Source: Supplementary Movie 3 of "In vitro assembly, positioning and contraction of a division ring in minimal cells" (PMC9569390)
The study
The authors put purified or cell-free-made E. coli division proteins (FtsZ, FtsA and the Min proteins) inside giant lipid vesicles and film how they behave. There are no living cells.

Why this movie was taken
It tests the cell-free setup with FtsZ and FtsA only, without Min proteins. Vesicles (POPC/POPG) hold the PURE transcription-translation mix, 5 nM ftsA DNA template, 2 µM purified FtsZ labelled with Alexa488, and the crowding agent Ficoll70 (50 g/L). FtsA, known as a membrane adaptor for FtsZ, is made during the recording. Green is FtsZ-Alexa488; FtsA and the membrane are not labelled. Single panel, confocal, several vesicles in the field; whether frames are single planes or projections is not stated for this movie. Recording began after 20 min at 37 °C. The printed clock (hh:mm:ss) runs from 00:00:00 to 01:06:20 over 200 frames, about 20 s apart. Scale bar 10 µm.

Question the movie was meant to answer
Does the distribution of FtsZ inside the vesicles change while FtsA is being expressed, and if so how, when and where?

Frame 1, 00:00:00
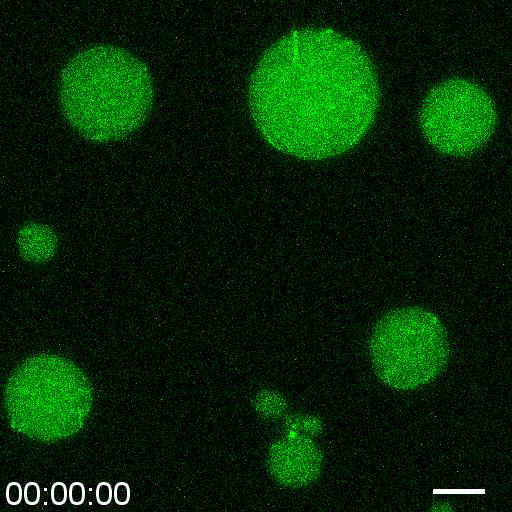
FtsZ is still mostly dissolved inside these vesicles, and only a small fraction appears to have assembled into structures at the membrane. FtsZ is a tubulin-like GTPase that polymerizes with GTP, which the PURE mix supplies, but it does not bind lipid well by itself. In E. coli, FtsA inserts an amphipathic helix into the inner membrane and grips the C-terminal tail of FtsZ, tethering the filaments from which the division ring is built. Here each liposome must transcribe and translate its own FtsA, while FtsZ is present from the start and Ficoll favours filament bundling. The experiment therefore asks whether accumulating adaptor moves FtsZ from lumen to membrane, and in what form.

FtsZ-Alexa488 fills the vesicles, roughly 7 to 25 µm across, almost evenly, as expected for monomers and short polymers too small to resolve. The largest vesicle already holds a short straight filament, probably a bundle, reaching in from its edge, with bright foci along the nearby rim; the vesicle at lower left has a few rim foci too. Since 20 minutes at 37 °C preceded this frame, some FtsA has probably been made, and these may be the first recruited assemblies. Crowding-induced bundles or aggregates remain possible, because FtsA is unlabelled. The bright spot where small vesicles touch is equally ambiguous.

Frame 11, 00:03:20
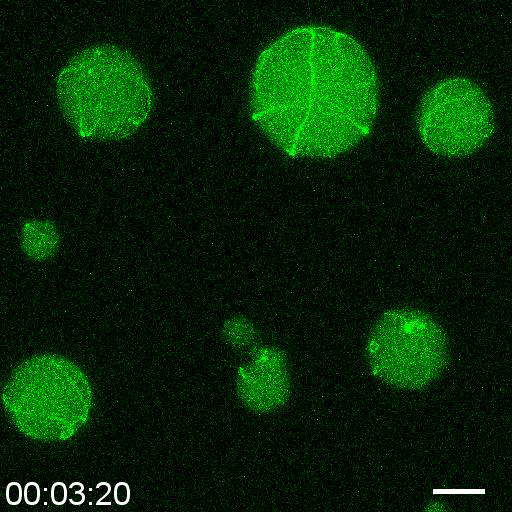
FtsZ is rapidly assembling from the dissolved pool into a filament network, in nearly every larger vesicle within the same three minutes. In the largest, the short bundle lengthened from about 5 µm to almost the full width in under two minutes. By 02:40 side strands had joined it, with bright foci where strands reach the rim. Growth this fast probably reflects polymerization plus lateral bundling, aided by Ficoll. The timing and rim anchoring favour newly made FtsA crossing a recruitment threshold, over aggregation alone. Whether strands cross the lumen or follow the curved membrane is unresolved. The lumen still glows, so much FtsZ remains soluble.

Several outlines turn slightly angular at bright foci, notably in the lower-left vesicle from 00:40 and the upper-left one by 01:20, so the anchored filaments may be stressing the membrane. The lower-right vesicle differs: rim foci give way to a mobile bright cluster, and a tiny ring appears at its edge, perhaps a curled filament or FtsZ coating a small membrane bud.

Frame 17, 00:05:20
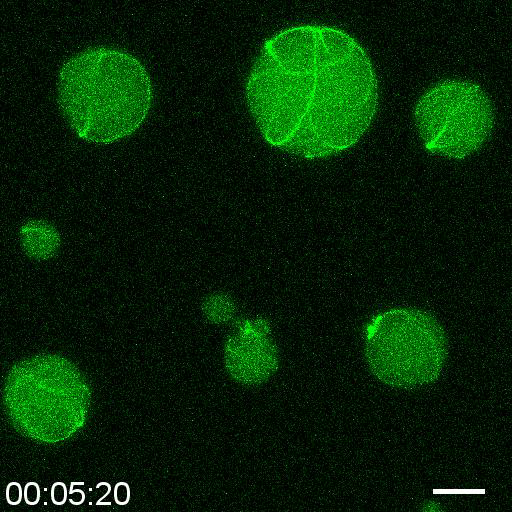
FtsZ is now reorganizing more than newly nucleating: the existing bundles slide, bend and join, and more of the protein lines the membrane. In the largest vesicle the long strand stays anchored at one end, while its other end moves along the rim and changes from a sharp contact at a focus into a smooth curve continuous with the rim, and arcs form near the anchored end. Such curves favour bundles lying on the curved membrane over cables crossing the lumen, although vesicle rotation could contribute. Mobile attachments would fit FtsA-tethered filaments in a fluid bilayer, remodelled by GTP-driven subunit turnover.

The upper-left vesicle develops a nearly continuous FtsZ rim and looks rounder, so its earlier angularity may have been transient. In the upper-right vesicle, a faint edge strand becomes a bright bundle ending in a rim focus. The lower-right cluster reaches the rim by about 04:40 and flattens against it by 05:20, while the tiny ring disappears, perhaps absorbed or out of focus.

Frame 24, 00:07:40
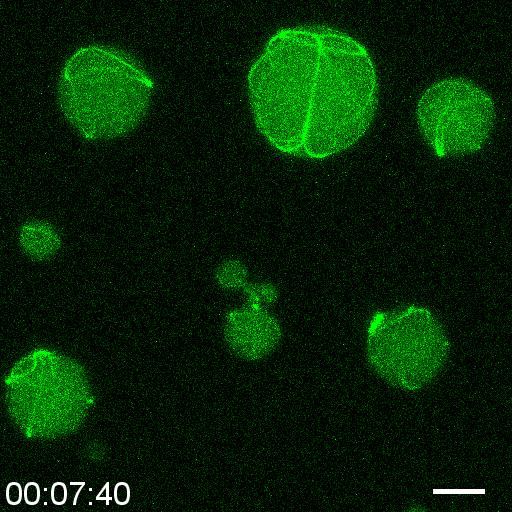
The FtsZ bundles are consolidating into stronger cables and loops, and the membrane now yields where they attach. In the upper-left vesicle, an almost smooth rim gives way by 06:40 to a looped strand meeting the rim at a sharp corner. By 07:20 the strand is a closed, D-shaped loop, which then flattens until, at 07:40, one end tapers into a bright, slightly protruding tip. The angularity I called transient has therefore returned, in step with the bundles.

The lower-right vesicle makes the stronger case: its cluster thickens at the edge while the neighbouring membrane flattens, then looks slightly concave, up to a second filament-lined corner. Stiff bundles resisting curvature, or pulling on a floppy membrane, could do this; in other reconstitutions, membrane-tethered FtsZ deforms vesicles once they are deflated but not while they are tensed (PMC8175707).

In the largest vesicle, the long strand straightens and its lower end joins arcs continuous with the rim, while the outline becomes faintly lobed. This is not yet constriction, because lumen still lies on both sides of the strand without a clear neck.

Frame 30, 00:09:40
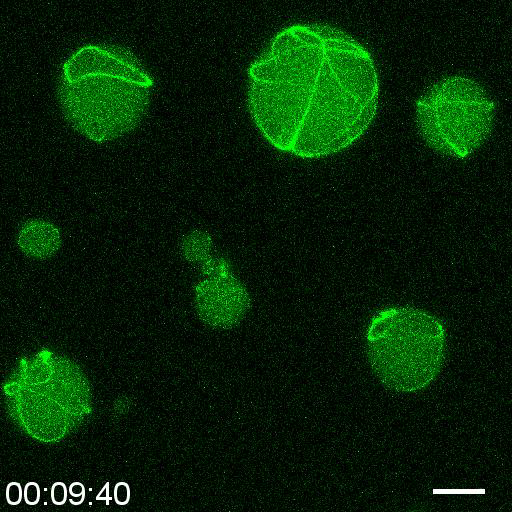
FtsZ bundles are now turning as loops and joining into a branched mesh, and the membrane reshapes where they bend. In the upper-left vesicle, the closed loop flattens into one thick bar between two protruding tips at 08:20, then reopens as a teardrop by 09:40. A loop that shuts and reopens within about two minutes is most simply a ring on the curved membrane turning edge-on, although its strands could also have zipped and parted. The lower-right cluster likewise unfurls into a loop by 08:40. That vesicle's outline then rounds up, so the concavity I stressed earlier was reversible.

The largest vesicle gives stronger evidence of deformation: a filament-lined notch deepens between two bulges at its upper left, while thin branches spread from the upper junction. The lower-left vesicle gains small FtsZ-lined protrusions, perhaps membrane buds, and a large loop. These changes fit tethered, curved bundles bending floppy membrane, but no vesicle divides, and bright lumens show much FtsZ remains soluble.

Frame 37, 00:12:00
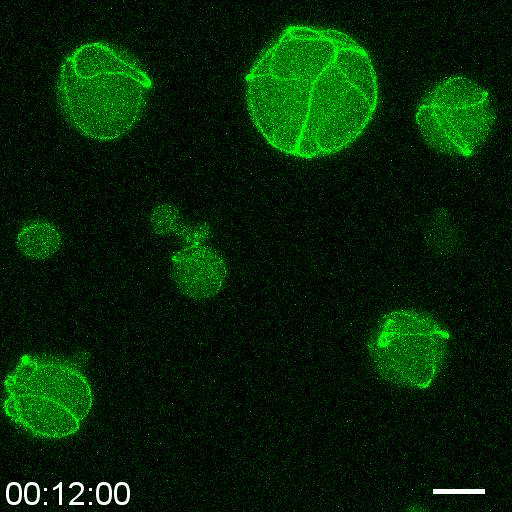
The FtsZ network is now rearranging through its junctions, with no clear net growth, and its membrane deformations are proving dynamic. In the largest vesicle, the notch I treated as strong evidence of deformation fills out over about a minute, leaving a nearly straight flank between two anchored foci. The long strand bends where a side branch meets it, suggesting that joined bundles pull on or redirect one another, probably through sliding, lateral association and subunit turnover.

In the upper-left vesicle, the teardrop persists, but its strands run together near the tip into a thicker bundle, as if zipping. The lower-right loop compacts into a bright cluster by 11:20; by 12:00 a bundle links it to a protruding tip, and the outline is angular again. The lower-left vesicle keeps small FtsZ-lined bulges beside a broad arc.

The smaller vesicles show mainly foci or faint rims, possibly reflecting uneven encapsulation or FtsA synthesis. None divides.

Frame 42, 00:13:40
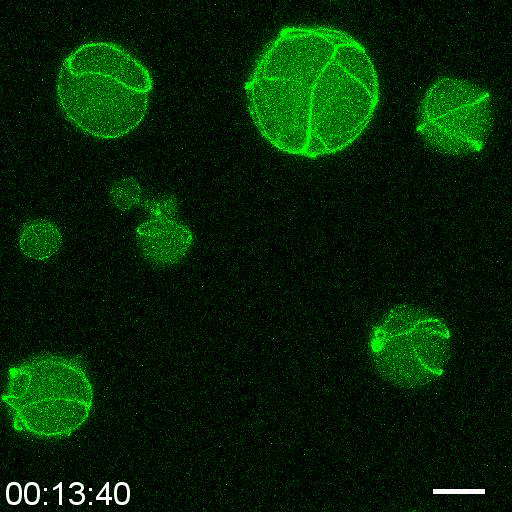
FtsZ bundles keep switching between bent and straight, and opened and zipped states, and the membrane corners follow. In the upper-left vesicle, the strands I described as zipping separate again. The teardrop widens into a kidney-shaped loop and its sharp tip blunts by 13:40, so that bundling was reversible. The upper-right vesicle goes the other way: its curved strands straighten from about 13:00 into a V joining three rim foci, and its outline turns angular there. This fits stiff or tensed bundles loading the membrane at their ends, although rotation could change how curved they look.

The clustered vesicle in the middle corrects my view that smaller vesicles hold mainly foci. A second focus appears opposite the first by 13:20, strands link them by 13:40, and both sites become corners. Its lag probably reflects slower FtsA accumulation.

The lower-left bulges flatten, then return as pointed protrusions. The largest network barely changes, perhaps stabilized by its many junctions.

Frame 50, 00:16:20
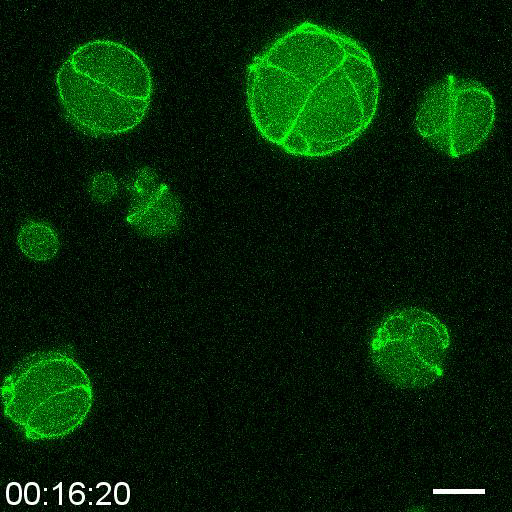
The FtsZ networks now turn with their vesicles almost as connected frameworks, while individual strands still bend and straighten. In the largest vesicle the strands, rim foci and corners shift clockwise together by roughly 15 to 20° with the junctions mostly intact. The corners therefore travel with the filament attachments, supporting FtsZ as their cause. Some movement I earlier credited to sliding bundles may have been such rotation.

The upper-right V turns counterclockwise. One arm stays straight and now spans the vesicle between two protruding tips, while the other opens into a broad arc. In the clustered vesicle, the strands form a narrow loop by 15:20, then a straight bar between two corners. A closed ring tilting edge-on or a loop zipping into a bundle would fit.

The upper-left kidney-shaped loop straightens along its inner strand as the outline smooths, while the lower-right strands curl into lobes. The bars are not division septa: no vesicle narrows or splits.

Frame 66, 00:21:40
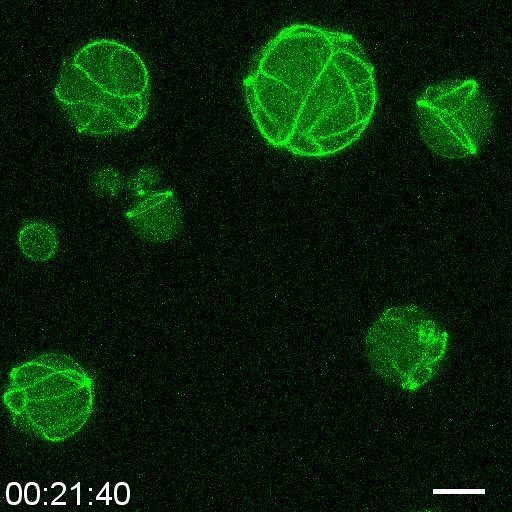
FtsZ is adding branches to its larger networks while existing bundles repeatedly open and close. In the upper-left vesicle, the formerly sparse lower half gains faint strands by about 19:00, which by 21:40 form a branched mesh with corners at its rim contacts. The largest vesicle also gains fine strands between its main cables. Continued FtsA synthesis probably recruits more FtsZ, although strands could also rotate into focus.

The upper-right bar turns further counterclockwise, showing two closely spaced strands at 17:20 and again at 20:00; its broad arc then straightens into a second arm ending in a protruding corner. The clustered vesicle's bar also reopens into a narrow loop. This favours flattened or edge-on rings on the membrane over single rods, though unzipping remains possible.

In the lower-right vesicle, strands compact into a cluster, then show two tiny loops near the edge. A similar ring borders the lower-left bulge, perhaps encircling a bud's neck or outlining the bud itself. None pinches off.

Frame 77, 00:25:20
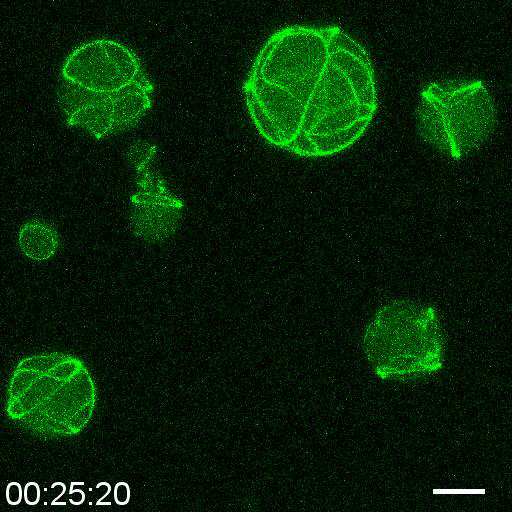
FtsZ is closing more bundles into loops and loading vesicle corners through them, and it now assembles in the smallest compartments too. In the upper-left vesicle, the upper strands become a complete oval while the mesh below rounds into smaller loops with protruding tips and sagging membrane between them. Intrinsic filament curvature could favour such loops.

The lower-right vesicle's tiny loops merge into a mesh by 23:00. A straight bundle then spans two corners, flattens the edge and turns clockwise with them, supporting the bundle as the cause.

In the upper-right vesicle, the bar opens into a narrow loop around 23:00–24:00 and rezips by 25:20, its arms now forming a Y. The clustered vesicle's bar, about 9 µm long, also reopens as it turns. Its small neighbours gain strands, probably reflecting later FtsA accumulation, and the small left vesicle now carries a ring about 7 µm across near its rim.

The lower-left ring persists at the vesicle edge, changing in size and ending the interval as a small teardrop joined to a longer loop, so it could still mark a bud's neck or simply be a small loop. The largest network stays nearly fixed; nothing divides.

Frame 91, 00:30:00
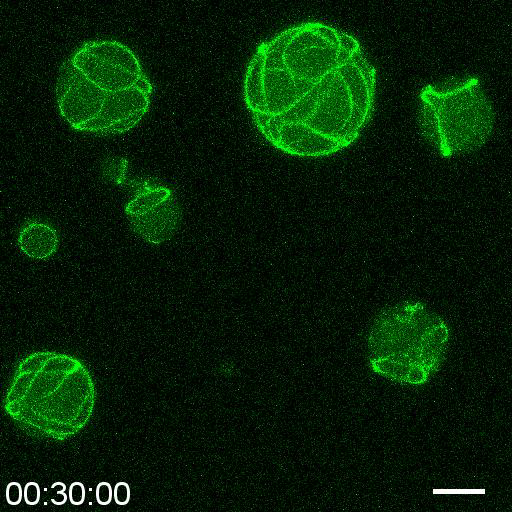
Many of the straight bars now look like closed FtsZ rings or loops seen edge-on, which weakens my unzipping and rezipping account. In the upper-right vesicle, the long arm opens through a narrow loop into a broad, round-ended U by 28:20, then closes to a bar with a bright tip by 30:00. Reversible tilting explains this simply, and the tip may be bright partly because both sides overlap, though bundling and unbundling could contribute. The clustered vesicle's bar likewise becomes a complete ellipse, narrows and reopens tilted, without the ring shrinking.

The largest network, which I called nearly fixed, turns clockwise by about 35°, main junctions intact, while a rounded loop becomes clear near its top. That loop may be new or have rotated into view.

In the upper-left vesicle, the small lower loops give way to a few broad ones and most protruding tips smooth out, perhaps because bundles merge and relax. The lower-right bar also opens into a flattened loop as its edge rounds. No vesicle constricts or divides.

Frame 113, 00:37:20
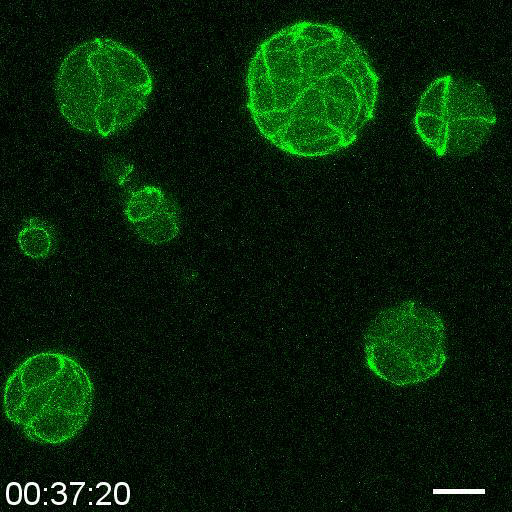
FtsZ networks in the larger vesicles are reconnecting into more polygonal meshes, while the rings in two small vesicles begin to narrow. The ring in the clustered vesicle shortens along its long axis from about 9.0 to 7.5 µm, and the small left ring from about 6.7 to 5.8 µm, leaving dim lumen beside it. Tilting cannot shorten the long axis of a ring seen whole, so each ring is either contracting or sliding toward a narrower part of its vesicle; no clear neck forms.

The upper-right vesicle best supports edge-on rings: its two arms open into adjoining loops by 32:20, then one side closes into a double, nearly straight strand by 35:00. A further strand emerges and by 37:20 reaches from that bar to a small tip on the opposite rim, either newly assembled or rotated into view.

In the largest vesicle the main strand bends into an S and the round upper loop gives way to angular meshes. There is little rotation, so bundles themselves must be remodelling, probably by sliding, merging and subunit turnover. The upper-left network coarsens to a few wavy strands. The lower-right clusters disperse into a faint mesh. In the lower-left vesicle, the pointed tip gives way to a shallow notch where loops meet.

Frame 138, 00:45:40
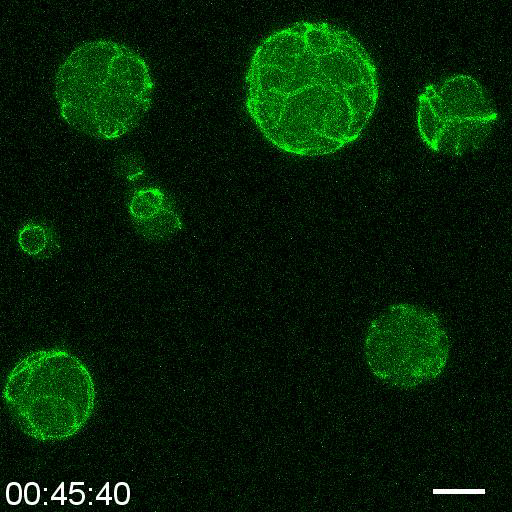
The FtsZ networks are diverging: some bundles strengthen and reshape their vesicle, others disperse, and the two small rings keep narrowing. The clustered vesicle's ring goes from about 7.5 to 6.2 µm and the small left ring from about 5.8 to 5.0 µm. Between about 38:40 and 43:20 a shallow shoulder separates the clustered ring from the rounded main lumen, which fits modest local constriction, although adjoining small vesicles blur the outline and poleward sliding remains possible. FtsA–FtsZ rings made this way do form bud necks in other liposomes (PMC7527988).

In the upper-right vesicle, the bar opens into two adjoining ellipses by 40:00, as expected for tilting loops. By then the faint strand to the far tip has become a thick cable, probably by merging with neighbouring strands. By 45:40 it joins the narrowing loops in a Y; the membrane beside them flattens, and a small loop protrudes beside a rounded bulge, fitting bundles under load.

In the largest vesicle, the S-shaped strand gives way to a broad rounded loop. The lower-right mesh breaks into scattered short pieces by about 41:00 and its outline rounds up; the upper-left strands also fade. Turnover, falling GTP or rising FtsA could explain this. Bleaching alone cannot, because the upper-right vesicle has dimmed about as much and keeps its cables.

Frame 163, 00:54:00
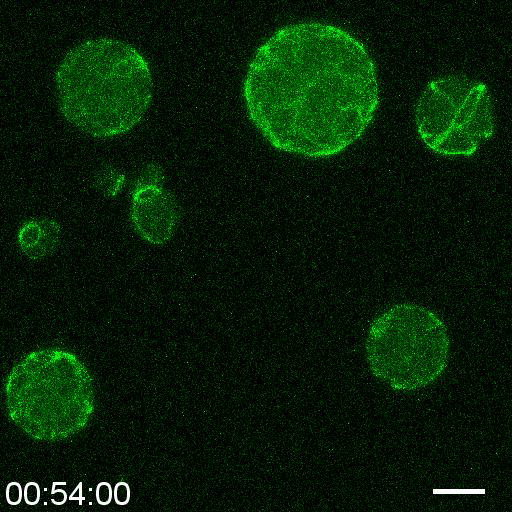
FtsZ is now leaving the thick cables in most of the larger vesicles. In the largest vesicle the mesh thins from about 50:00 to faint strands and a patchy rim. The lower-left loops break into short pieces and foci by 52:40, and that outline loses its pointed corner, again implicating bundles in the deformation. Bleaching alone is unlikely: the larger vesicles have all dimmed to a little over half their starting level, yet the upper-right one keeps bright bundles. Falling GTP could cause this; so could rising FtsA, which opposes FtsZ bundling on lipid monolayers (PMC5508204).

In the upper-right vesicle, the cable I attributed to merging strands opens into an elongated loop by 47:40, widens until about 52:40 and narrows again, so it was probably a loop seen edge-on or zipped. Its membrane still bears protruding corners.

The two small rings continue to narrow, the clustered one from about 6.2 to 4.8 µm and the left one from about 5.0 to 4.3 µm. The clustered ring has lost nearly half its width since 30:00 and now lies where the main lumen meets a small neighbour. Contraction, or sliding onto a narrower junction, both fit; nothing divides.

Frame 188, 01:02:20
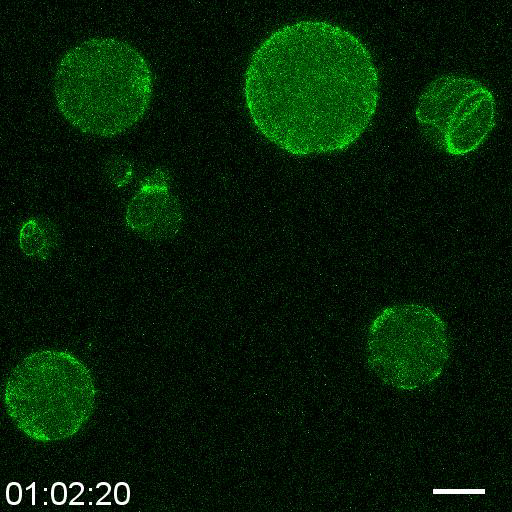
In most larger vesicles, FtsZ has lost its cable network and is back to a mostly dispersed state. The largest vesicle's faint inner strands are nearly gone by about 56:40–58:00, leaving an even glow and a patchy rim. The upper-left and lower-left vesicles likewise become smooth and round. The protein is still there, so filaments have probably shortened or unbundled; falling GTP or excess FtsA both remain possible.

The upper-right vesicle keeps its bundles: its narrow loop swings open into a bright oval about 13 µm long, with a second strand inside. Corners soften there, though one tip persists. This survival suggests each vesicle's reaction runs its own course, perhaps through different encapsulated contents.

In the clustered vesicle, the narrowed ring turns into a bright bar about 4.5–5 µm long between the main lumen and its small neighbour, while a larger, fainter loop appears in the main lumen. The bar fits the same ring seen edge-on. It sits at a narrow junction, but the neighbour was already there, so this is no proof of constriction. The small left ring, pressed to one pole, narrows slightly further to about 4 µm by 60:00 and looks flatter, as if tilting, while a second, fainter loop forms beside it. No vesicle divides.

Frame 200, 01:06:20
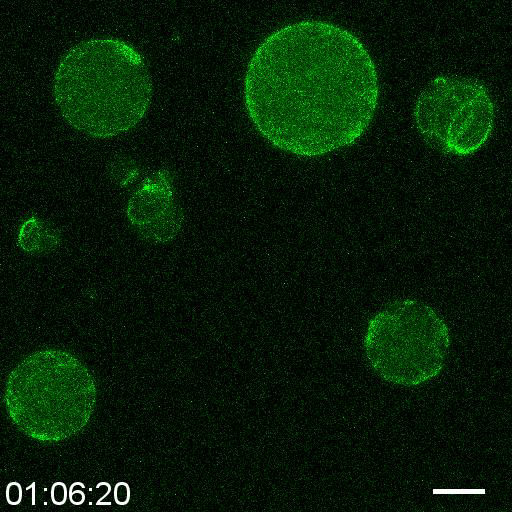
FtsZ ends the recording in two states: mostly dispersed, with a patchy membrane layer, in four of the five larger vesicles, and still bundled in the upper-right and smallest ones. The persistent rim patches suggest FtsA still tethers short filaments, so losing the cables need not mean losing attachment. In the upper-left vesicle, one patch travels about 45° along the rim and becomes brighter and better defined; membrane sliding or vesicle rotation would both fit. The largest vesicle stays almost perfectly round, as expected once no cable loads its membrane.

The upper-right oval dims slightly and its left-hand tip disappears, while a tiny ring appears at the top, so even this surviving network is still remodelling. In the clustered vesicle, the bright bar breaks into uneven foci beside a loop that narrows and reopens, so I cannot confirm that the bar was a stable edge-on ring.

Over the movie, FtsZ assembled, deformed membranes reversibly and largely dispersed; rings narrowed in two small vesicles, but no vesicle visibly divided.

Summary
FtsZ polymerizes with GTP, and FtsA, made by each vesicle's own transcription-translation reaction, is known from other work to tether it to membrane. At 00:00:00 FtsZ is mostly dissolved, with one short bundle and a few rim foci. By 03:20 bundles have grown in nearly every larger vesicle, and by 09:40 they form loops and a branched mesh, probably on the inner membrane surface. Smaller vesicles follow later: the clustered one gains strands near 13:40 and its neighbours by 25:20. The networks branch, bend, reconnect and turn, many bars proving to be loops seen edge-on, and vesicle corners form and relax with the bundles, suggesting that FtsZ loads a floppy membrane. From about 30 min, rings in two small vesicles narrow steadily. Between about 40 and 58 min, four of the five larger vesicles lose their cables, the lower-right first, and become rounder, keeping a diffuse lumen and patchy rim. The upper-right and smaller vesicles keep bundles to the end at 01:06:20. No vesicle visibly divides.

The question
Yes, the distribution changes. FtsZ goes from a nearly even lumenal pool (00:00:00) to membrane-associated cables and loops within about 3–10 min of recording (03:20, 09:40). The meshes branch further (21:40, 37:20), then mostly disperse after about 40–50 min, leaving rim patches (01:06:20). Much FtsZ stays soluble throughout. The movie answers how, when and where clearly at the scale of whole vesicles. Loops that run smoothly into the rim and turn with the vesicle favour strands on the membrane over cables crossing the lumen, without proving it. It cannot show that FtsA causes the change, because FtsA is unlabelled and there is no FtsA-free control here; the timing and rim attachment support it, and in a similar liposome system FtsZ stayed in the lumen when the *ftsA* gene was left out (PMC7527988).

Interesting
1. Cables dissolve late while rim signal persists, at different times in different vesicles. Bleaching alone is unlikely: the larger vesicles all dim to roughly half, yet the upper-right bundles survive. Falling GTP or excess FtsA could shorten or unbundle filaments; FtsA opposes FtsZ bundling on lipid monolayers (PMC5508204). In another movie of this study, where FtsZ is synthesized along with FtsA, meshes last past 80 min, which suits a ratio effect but differs in other ways too. I am confident of the loss, not its cause. Test by replenishing GTP, varying *ftsA* DNA, and labelling FtsA.

2. Corners travel with bundle ends and disappear when cables do: the upper-left outline departs from a circle by about 3–4% of its radius at 09:40–25:20 but under 2% by the end, while the still-bundled upper-right vesicle stays angular. I am fairly confident of the association, but unsure whether stiffness or active force is responsible. Test with a membrane dye, osmotically tensed vesicles and GTPase-deficient FtsZ.

3. Two rings narrow: in the clustered vesicle from about 9 to 4.8 µm between 30:00 and 54:00, in the small left one from about 6.7 to 4.3 µm. I am confident that they narrow, since tilt cannot shorten a ring's long axis, but not that the membrane constricts: only a shallow shoulder appears beside the clustered ring, and sliding to a pole or junction would also fit. Test with fast 3D imaging of ring and membrane, comparing ring perimeter with local vesicle width.

